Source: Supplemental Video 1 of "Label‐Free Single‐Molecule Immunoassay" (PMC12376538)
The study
The authors develop a sandwich immunoassay read by plasmonic scattering microscopy. Capture antibodies on a gold-coated glass slide pull a biomarker out of the sample, the sample is washed away, and unlabelled detection antibody in buffer flows over the surface while a camera records it. There are no cells.

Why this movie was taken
The two supporting videos illustrate specific and nonspecific binding at the sensor surface. The caption does not say which kind this one shows, nor the biomarker or sample used. The image is a single greyscale panel with no dye; contrast comes from scattered laser light (660 nm), and the intensity of a bound particle scales with its molecular weight. In the authors' processing, frames are averaged and subtracted from later ones to remove static background, so changes at the surface stand out; the movie appears to be such a processed sequence, but this is not stated. The printed clock runs from 0 to 16.7 s. Scale bar 1 µm.

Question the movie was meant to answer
Do spots appear on this small patch of surface, and if so where, when, and how does each change over time?

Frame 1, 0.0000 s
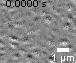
The system is a layer of capture antibodies on gold, meant to hold biomarker molecules taken from a sample that has since been washed away. Detection antibody, probably an IgG of about 150 kDa, diffuses in from the flowing buffer. If it recognises a free epitope on a captured biomarker, it completes a sandwich. It may instead stick weakly to bare gold, to the capture layer or to leftover protein. The plasmonic field reaches only about a hundred nanometres into the buffer, so an antibody should register when it settles at the surface, as a diffraction-limited spot far larger than the molecule itself. The test is whether molecules arrive and how long they stay: a high-affinity sandwich should usually outlast a weak contact, though one event's duration cannot prove which it is.

At the start, no molecule can be confidently identified as bound. The surface shows patchy contrast without an isolated, compact bright spot, including in the enlarged region. Several patches pair a dark side with a bright side in much the same orientation, which suggests imperfectly subtracted gold roughness after slight drift rather than antibodies. Biomarkers may already be in place, but anything static would be largely subtracted, so this frame cannot show which sites are occupied.

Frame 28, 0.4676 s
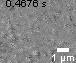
No detection antibody can be seen settling on this patch during the first half second: no compact bright spot appears and stays in place. The paired dark and bright patches strengthen slightly at first, then fade together across the whole surface until only fine grain remains at 0.47 s. Antibodies leaving the surface would not do this, because each bond breaks independently and a departing molecule should change one spot abruptly. A shared, gradual fade supports the earlier reading of gold roughness, with the sensor's small drift relative to the reference probably slowing or being averaged out.

Antibodies may still be passing overhead. An IgG diffusing at roughly 40 µm²/s crosses the plasmonic field in about a tenth of a millisecond, too briefly to form a spot. Half a second without a visible arrival on about 30 µm² is compatible with sparse binding and does not show that captured biomarker is absent. The quieter background should make a later arrival easier to recognise.

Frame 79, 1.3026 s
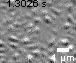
A molecule has probably reached the surface, perhaps a detection antibody, while the gold slide itself shifts under the optics. Between 1.00 and 1.17 s a compact bright spot appears beside the right end of the scale bar and stays in place at 1.30 s. It lacks a clear dark partner, as expected for added protein mass, and is brighter than the slide's movement accounts for at that site. The sequence behaves like a running difference between neighbouring averages of about 0.4 s, so an abrupt landing should brighten over about 0.4 s, as this one does, and would then fade even if the molecule stayed. The spot's duration therefore cannot separate a sandwich from nonspecific sticking.

The widespread change is different: from about 1.0 s, paired bright and dark patches strengthen together with a largely shared orientation. Independent binding would not do this, so renewed drift of gold roughness is likelier, perhaps from flow, vibration or heat; drift is therefore intermittent, not simply slowing as I suggested. A spot at the lower edge brightens earlier but gains a dark flank, so it remains ambiguous. Another glow left of the scale bar, clearest at 0.87 s, fades into the pattern and may be a brief contact or noise.

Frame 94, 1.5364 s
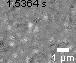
A second molecule has probably settled, left of the patch's centre. As the gold's drift pattern fades across the surface between about 1.34 and 1.54 s, a compact bright spot there becomes distinct by 1.40 s and nearly holds its place and brightness. Drift alone should have made it fade with its neighbours, so added protein mass fits better; its arrival time is uncertain because it emerged from a bright patch already present at 1.30 s.

The earlier candidate beside the scale bar dims from about 1.40 s and is faint at 1.54 s. This is the timing expected when a running reference takes in a molecule that is still bound. A release should instead leave a dark spot, and none is visible there yet. The fade therefore neither shows that an antibody detached nor weakens the binding reading.

Several dimmer spots remain where bright halves of drift pairs lay, so they are probably residual gold scattering, though weak contacts are possible. The lower-edge spot mostly fades with the drift, favouring gold roughness.

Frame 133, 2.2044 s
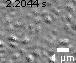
The gold slide appears to rock back and forth, while the molecule left of centre fades in a way that does not require it to have left. The paired patches strengthen to about 1.77 s, nearly vanish by 2.00 s, then return at many of the same sites with bright and dark sides swapped by 2.20 s. Bound protein adds scattering and would not reverse like this; fixed gold roughness displaced first one way, then the other, would, perhaps through vibration or pulsing flow.

The left-of-centre spot stays bright to about 1.7 s and is lost by 2.00 s. A molecule that landed once and stayed would fade like this as a running reference took it in. One that left should leave a dark spot, and I see none at this site or beside the scale bar by 2.20 s. A fainter spot about 0.7 µm to its lower right and a dark patch to its upper right come and go over much the same period; they may be the molecule's interference flanks rather than further molecules. The spot's centre shifts by about 0.1 µm as the drift turns, so overlapping gold still contributes and the landing is probable rather than secure. No new arrival stands out at 2.20 s.

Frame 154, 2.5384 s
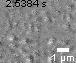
No detection antibody can be shown to reach the surface in this third of a second. The likeliest contact lies about half a micrometre up and left of the scale bar, where a faint glow at about 2.34 s becomes a compact spot by 2.44 s and holds its place to 2.54 s. Nearly the same site glowed at 0.87 s, and this brightening is no stronger than the slide's movement can produce there, so residual gold is likelier than added protein, although a brief weak contact is possible. Neither earlier landing site shows a clear dark spot of its own, so nothing yet indicates that those molecules have left.

Elsewhere, the paired patches keep their sites, but their bright sides turn from upper right through above to the left as they fade. Fixed gold shifting in a changing direction would do this. My back-and-forth rocking was therefore too simple: the slide probably wanders in two dimensions relative to the reference.

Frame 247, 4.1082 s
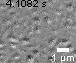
A molecule has probably left the surface near the right edge. A compact dark spot emerges there by about 3.5 s, is darkest at about 3.64 s and has largely faded by 4.0 s. An abrupt loss of bound mass should darken a running difference and recover over about 0.8 s, as this site does, and the spot remains clear at 3.77 s while the drift pairs weaken. I saw no landing there, so the molecule may have been bound before recording: captured biomarker, leftover protein or an earlier antibody. A bright patch beside it keeps local gold movement possible.

No antibody securely arrives. The glow up and left of the scale bar is lost by 3.07 s, becomes a dark–bright pair at 3.61 s, a compact spot at 3.84 s and a pair again at 4.11 s. Repeated landings on one captured biomarker are possible, but fixed gold roughness explains this alternation better. A weak spot left of centre at 3.07 s broadens by 3.34 s and is gone at 3.84 s, perhaps a brief nonspecific contact.

The gold shifts in bursts: bright sides lie below dark ones at 2.81 s, mostly above at about 3.5 s and below again at 4.11 s, with quieter spells between. Such movement could hide weak binding.

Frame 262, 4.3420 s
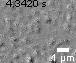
No detection antibody visibly joins the surface in this quarter second; the gold slide instead changes its direction of drift. The pairs with bright sides below dark ones weaken together and are almost gone by 4.24 s. Weaker pairs then return at many of the same sites with bright sides mainly to the left or upper left. Fixed roughness displaced along a new direction explains this shared turn, whereas independently binding molecules would not coordinate it, so the slide again seems to wander in two dimensions.

Up and right of centre, a compact dark spot forms by 4.28 s and persists to 4.34 s. An antibody leaving could look like this after subtraction, but no secure arrival preceded it and the bright half of a drift pair lay there at 4.11 s, so gold is likelier. An elongated glow well above the scale bar lasts from about 4.21 s, but it is not compact and gains a dark flank, so it is weak evidence of binding.

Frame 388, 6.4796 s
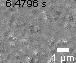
A particle clearly lands up and left of the patch's centre and probably stays. Its glow is visible by 4.44 s, saturates the display by about 4.6 s as a compact spot about half a micrometre across, peaks near 4.75 s and is gone by about 5.2 s. Rise and fall mirror each other over about 0.8 s, as one abrupt gain in bound mass would appear in a running difference of two 0.4 s averages. The fade is therefore best read as the reference taking in the particle, not as detachment. Release should leave an equally strong dark spot, and none appears here by 6.48 s, so the particle probably holds for at least 1.7 s. A sandwich would do this, but so would firm nonspecific attachment.

Its dark and bright flanks are probably interference. It lands within about 0.1 µm of the left-of-centre spot seen from 1.40 to 1.7 s, and the flanks lie in similar places. This makes that earlier spot more credible as a landing, perhaps with two molecules using neighbouring sites, though a local gold feature could shape both. A detection antibody is the expected molecule, but the signal far outshines the earlier candidates and saturates, so a heavier aggregate is possible. Only modest drift pairs return at about 5.41 s.

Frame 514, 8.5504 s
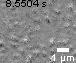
No detection antibody securely joins the surface in these two seconds, and the site of the particle that landed at about 4.75 s shows no dark release signal, so it is probably still held. The gold slide shifts one way and then back: pairs with bright sides mostly above dark ones at 6.81 s reverse at many of the same sites by 7.15 s and nearly vanish by 7.52 s. It then swings sideways. The lower-edge pair is dark on the left and bright on the right at 7.95 s, reverses by about 8.32 s, and pairs are mostly bright-side-up by 8.55 s.

The compact spots at 8.55 s, left of centre and up and left of the scale bar, have dark flanks and lie where dark halves stood at 7.15 s. Gold roughness probably explains both, although weak contacts could hide beneath it.

Near the left edge, a site bright at 6.48 s turns dark at 7.15 s and stays faintly dark at 7.52 s, after its neighbours have quietened. A contact lasting about half a second could produce this bright-then-dark sequence, but the site carries strong drift pairs and its neighbours reversed too, so slow drift remains likelier.

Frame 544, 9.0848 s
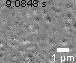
No detection antibody securely joins or leaves this patch in this half second; the gold slide goes through another burst of movement. Pairs with bright sides mostly above dark ones strengthen together until about 8.82 s and nearly vanish by 8.98 s. Weaker pairs return by 9.08 s, many with the sides swapped: left of centre, an elongated glow now lies where a dark half stood. Fixed roughness moving one way and then back explains this, supporting the gold reading of that site. The spot up and left of the scale bar fades by 8.75 s while most pairs strengthen, so a brief weak contact remains possible there.

The tiny bright point left of centre at 9.08 s is probably noise, being narrower than the diffraction-limited spot of a bound molecule.

At the right edge, a dark spot appears by about 8.82 s and outlasts the fading drift. A departing molecule could leave this, but no clear arrival preceded it and the image border cuts it off.

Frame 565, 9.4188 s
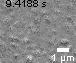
No detection antibody securely joins or leaves the surface in this third of a second; the gold slide makes another brief excursion and starts back. Pairs with bright sides mostly below dark ones strengthen together to about 9.2 s, then fade almost completely by 9.35 s. At 9.42 s weaker pairs return, several reversed: above the scale bar and at the lower edge, bright scattering now lies where dark halves stood. Fixed roughness moving one way and then back explains this, whereas bound protein would not invert.

The glow left of centre becomes more compact by about 9.29 s, as a settling antibody might, but it fades with its neighbours and then shows a dark side below, so gold remains likelier. The tiny point I called noise at 9.08 s broadens into the bright half of a drift pair, so it was probably gold roughness emerging.

The right-edge dark spot is no longer distinct. The signal of a true departure would also fade from a running difference within about 0.8 s, so its loss does not decide whether a molecule left there. Weak contacts could still hide beneath this movement.

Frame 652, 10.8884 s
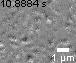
No detection antibody securely joins or leaves this patch in these 1.5 seconds; the gold slide makes several quick excursions with only short calm spells between. Pairs with bright sides mostly above dark ones are present from about 9.5 to 9.7 s, weaken by 9.82 s and flare strongly at 10.02 s. They fade by about 10.15 s, leaving mostly weak contrast until about 10.4 s, when a landing as strong as the one at 4.75 s would have stood out. By 10.62 s bright-side-up pairs strengthen again across the patch, and by 10.89 s many are weaker and reversed, as fixed roughness moving back would be.

A compact spot up and right of centre at 10.89 s resembles a landing, but it lies where a dark half stood at 10.62 s, so gold is likelier. Nearly the same site also brightens at 9.65 s, while pairs elsewhere keep their orientation, and becomes faint and grainy by 9.89 s. A brief, weak contact is possible there, but its location among recurring drift pairs makes it poor evidence of a sandwich.

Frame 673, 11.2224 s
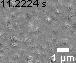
A detection antibody may have settled up and right of the patch's centre, because its spot outlasts the movement of the gold around it. Pairs with bright sides below dark ones peak at about 10.92 to 10.99 s, fade quickly by 11.09 s and are nearly gone by 11.16 s. This spot loses its dark upper flank yet stays compact to 11.22 s, as added protein mass would once the overlapping gold signal cancelled. My preference for gold at 10.89 s is therefore less certain.

The spot does dim and narrow, and its centre moves up slightly, probably because the gold's share drops out; partial absorption into the running reference could also contribute. The site's history of drift pairs keeps residual gold possible, and the particle at 4.75 s was far brighter. A running difference shows even a lasting landing for only about 0.8 s, so the spot's duration cannot distinguish a sandwich from nonspecific sticking.

By 11.22 s weak specks return elsewhere, including one farther toward the upper right, but none is a secure arrival.

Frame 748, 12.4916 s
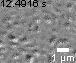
No detection antibody securely joins or leaves the surface through this interval. The compact spot up and right of centre is gone by 11.42 s, about when a running reference would take in a molecule that was still held, so its fade alone does not show unbinding. The site stays faintly dark through 11.62 s, darkens with the drift at 12.06 s, and becomes a pair with its bright side below at 12.49 s. Such swings make residual gold at least as likely as a captured molecule.

At the left edge, a compact bright spot strengthens from about 11.7 s, is clearest at 11.82 to 11.89 s and weakens by 12.02 s, while most of the surface is quiet. A landing could do this, but the image border cuts the spot off and drift pairs recur there. A fainter compact spot below and left of centre holds its place from 11.42 to 11.62 s, so a weak contact is possible there too.

The gold drives the larger changes. Bright-side-up pairs flare briefly at about 11.3 s, return from about 12.0 s, fade by 12.29 s, and come back reversed and stronger by 12.49 s, as fixed roughness moving one way and then back would.

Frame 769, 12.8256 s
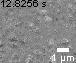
No detection antibody securely joins or leaves the surface in this third of a second; the gold slide peaks in another excursion and settles back through its reference position. Pairs with bright sides below dark ones are strongest at about 12.53 s, drop sharply by 12.59 s and are nearly gone by 12.76 s. At 12.83 s faint reversed contrast appears above the scale bar and at the lower edge, as fixed roughness starting to move the other way would produce.

The site up and right of centre again loses its dark upper flank and outlasts the fading drift, but by 12.83 s its glow is broader and displaced upward. It behaved similarly after the 10.9 s burst. A second landing on one captured biomarker is possible, but a repeat tied to drift favours a residual gold feature, further weakening my earlier binding reading. A fainter glow just left of the scale bar also outlasts the drift and shifts upward, so it is equally poor evidence of a sandwich.

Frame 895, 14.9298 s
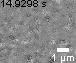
A molecule has probably left the surface near the left edge. A compact dark spot starts faintly at about 13.16 s, is darkest near 13.45 s and has faded by 13.89 s, with no equally strong bright partner. Its nearly symmetric course over about 0.8 s is how one abrupt loss of bound mass should appear in a running difference, and it is far stronger than the drift usually produces at this site. I saw no secure landing there beforehand, so the molecule may have been bound before recording: captured biomarker, leftover protein or an earlier antibody. No bright spot follows by 14.93 s, so nothing appears to rebind. Local gold movement remains possible, because weak drift pairs appear over the same period.

No detection antibody securely joins the surface. The gold slide makes a weak excursion, then a stronger one: pairs with bright sides mostly above dark ones at 13.53 s are nearly gone at 13.89 s, return strongly at many of the same sites at 14.23 s, collapse by 14.56 s and are weakly reversed by about 14.7 s. Only faint contrast remains at 14.93 s.

The glow up and right of centre is replaced by dark contrast at 13.53 s, strengthening the gold reading of that site.

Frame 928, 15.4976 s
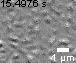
No detection antibody securely joins or leaves the surface in this half second; the gold slide stays near its reference position, then jerks. From 14.93 to about 15.30 s weak pairs hold their sites, mostly with bright sides below or to the lower right, and by 15.40 s they are fading. Within the next 0.1 s stronger pairs spread across the patch with bright sides above dark ones, reversing the contrast above the scale bar and at the left edge. Fixed roughness crossing its reference explains this, and the speed suggests a sudden knock or flow pulse, though the cause is not visible.

The best contact candidate lies just left of the scale bar, where a glow becomes fairly compact by 15.20 to 15.30 s. It weakens by 15.40 s, then broadens and moves upward with the new drift, as this site did after the 12.5 s burst, so gold is likelier. The compact spot near the right edge at 15.50 s has a dark lower flank and probably belongs to the same movement.

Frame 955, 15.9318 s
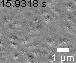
No detection antibody securely joins or leaves the surface in this 0.43 s; the gold slide completes the jerk and starts back the other way. Pairs with bright sides above dark ones are strongest at about 15.56 to 15.63 s, drop by 15.70 s and are almost gone by 15.87 s. By 15.93 s weaker pairs return with bright sides mostly below. A single step absorbed by a moving reference would simply fade, so this reversal suggests the slide actually moved back, as after a brief knock or pressure pulse.

The compact spot near the right edge brightens and fades with the drift, confirming gold as its likelier source. Up and right of centre, faint scattering emerges by 15.87 s, slightly before most pairs, but it gains a dark upper flank and lies where a dark half stood. The sharp dark spot near the lower edge replaces a bright half, so it is poor evidence of a departing molecule.

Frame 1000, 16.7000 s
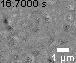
A molecule is probably leaving near the left edge as the movie ends. A compact dark spot there is faint at 16.57 s and strong at 16.70 s, while most of the patch stays quiet. It has been deepening since about 16.4 s, like the first half of the signal from an abrupt loss of mass, but the recording stops before any recovery, so local gold movement cannot be excluded. No clear arrival preceded it. A weaker dark spot about 0.6 µm to the lower right deepens over the same period, close to the departure site of 13.4 s; it may be an interference flank or a second molecule.

No detection antibody securely joins the surface, and the gold slide's return movement dies away. Pairs with bright sides mostly below dark ones persist to 16.07 s, largely fade by 16.17 s, and leave weak, mixed contrast.

Across the movie, the particle at about 4.75 s is the strongest landing, and its site shows no dark release signal in the 12 s that follow. Nor do the weaker, probable landings near 1.3 and 1.6 s. Lasting attachment fits a sandwich, but firm nonspecific sticking could also hold them, so this patch alone cannot decide.

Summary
Capture antibodies on gold hold biomarker molecules, and detection antibodies arriving in the buffer complete a sandwich if they recognise a free epitope. They may also stick elsewhere. Either contact adds scattering protein within the thin plasmonic field. The movie behaves like a running difference between neighbouring averages of about 0.4 s, so a molecule that lands and stays should appear as a bright pulse of about 0.8 s, and one that leaves as a dark pulse. Other plasmonic scattering work likewise reads bright spots as arrivals and dark spots as departures (PMC9523780).

Over 16.7 s, one particle clearly lands, up and left of centre, peaking near 4.75 s. Its pulse is symmetric and no dark pulse follows there, so it probably stays to the end. Two weaker landings are probable: beside the right end of the scale bar near 1.3 s, and left of centre near 1.6 s, within about 0.1 µm of the later particle. Dark pulses at the right edge (3.64 s) and near the left edge (13.45 s, and one still deepening at 16.70 s) are probable departures of molecules whose arrival was not seen. Elsewhere, recurring dark–bright pairs reverse at the same sites, probably as fixed gold roughness shifts back and forth.

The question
Yes, spots appear. The clear one rises from about 4.4 s, peaks near 4.75 s and is gone by 5.2 s, but that fade is best explained by the subtraction taking in a bound particle rather than by unbinding. Probable weaker landings peak near 1.3 and 1.6 s; other bright candidates, including those up and left of the scale bar and up and right of centre, are too closely tied to gold movement to count. Probable losses are centred at 3.64 and 13.45 s, with a third incomplete at the end. Lasting attachment for about 12 s favours a sandwich over weak contact, but the movie cannot prove specificity, because firm nonspecific adsorption would look the same.

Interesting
1. The particle at 4.75 s far outshines every other landing. It could be an antibody aggregate or other heavy particle rather than a single IgG (low confidence, because the display saturates). IgG is near the lower limit of this type of microscopy in other work (PMC9051210). Raw intensities calibrated with proteins of known mass, and detection antibody cleared of aggregates, would test this.

2. In the study's other supporting video, one site flips between strong bright and dark many times in about 16.6 s, as repeated gain and loss of scattering would. The particle here brightens once and shows no loss. This makes the present movie the likelier example of specific binding (a guess, since the labels are not given). Comparing hold times on surfaces with and without biomarker would test it.

3. The departures have no seen arrivals. Molecules bound before recording, perhaps captured biomarker or loosely held protein, may be leaving (moderate confidence for 3.64 and 13.45 s, lower for 16.70 s because the movie ends). Longer recordings with drift correction and a buffer-only control would show whether protein leaves without detection antibody.

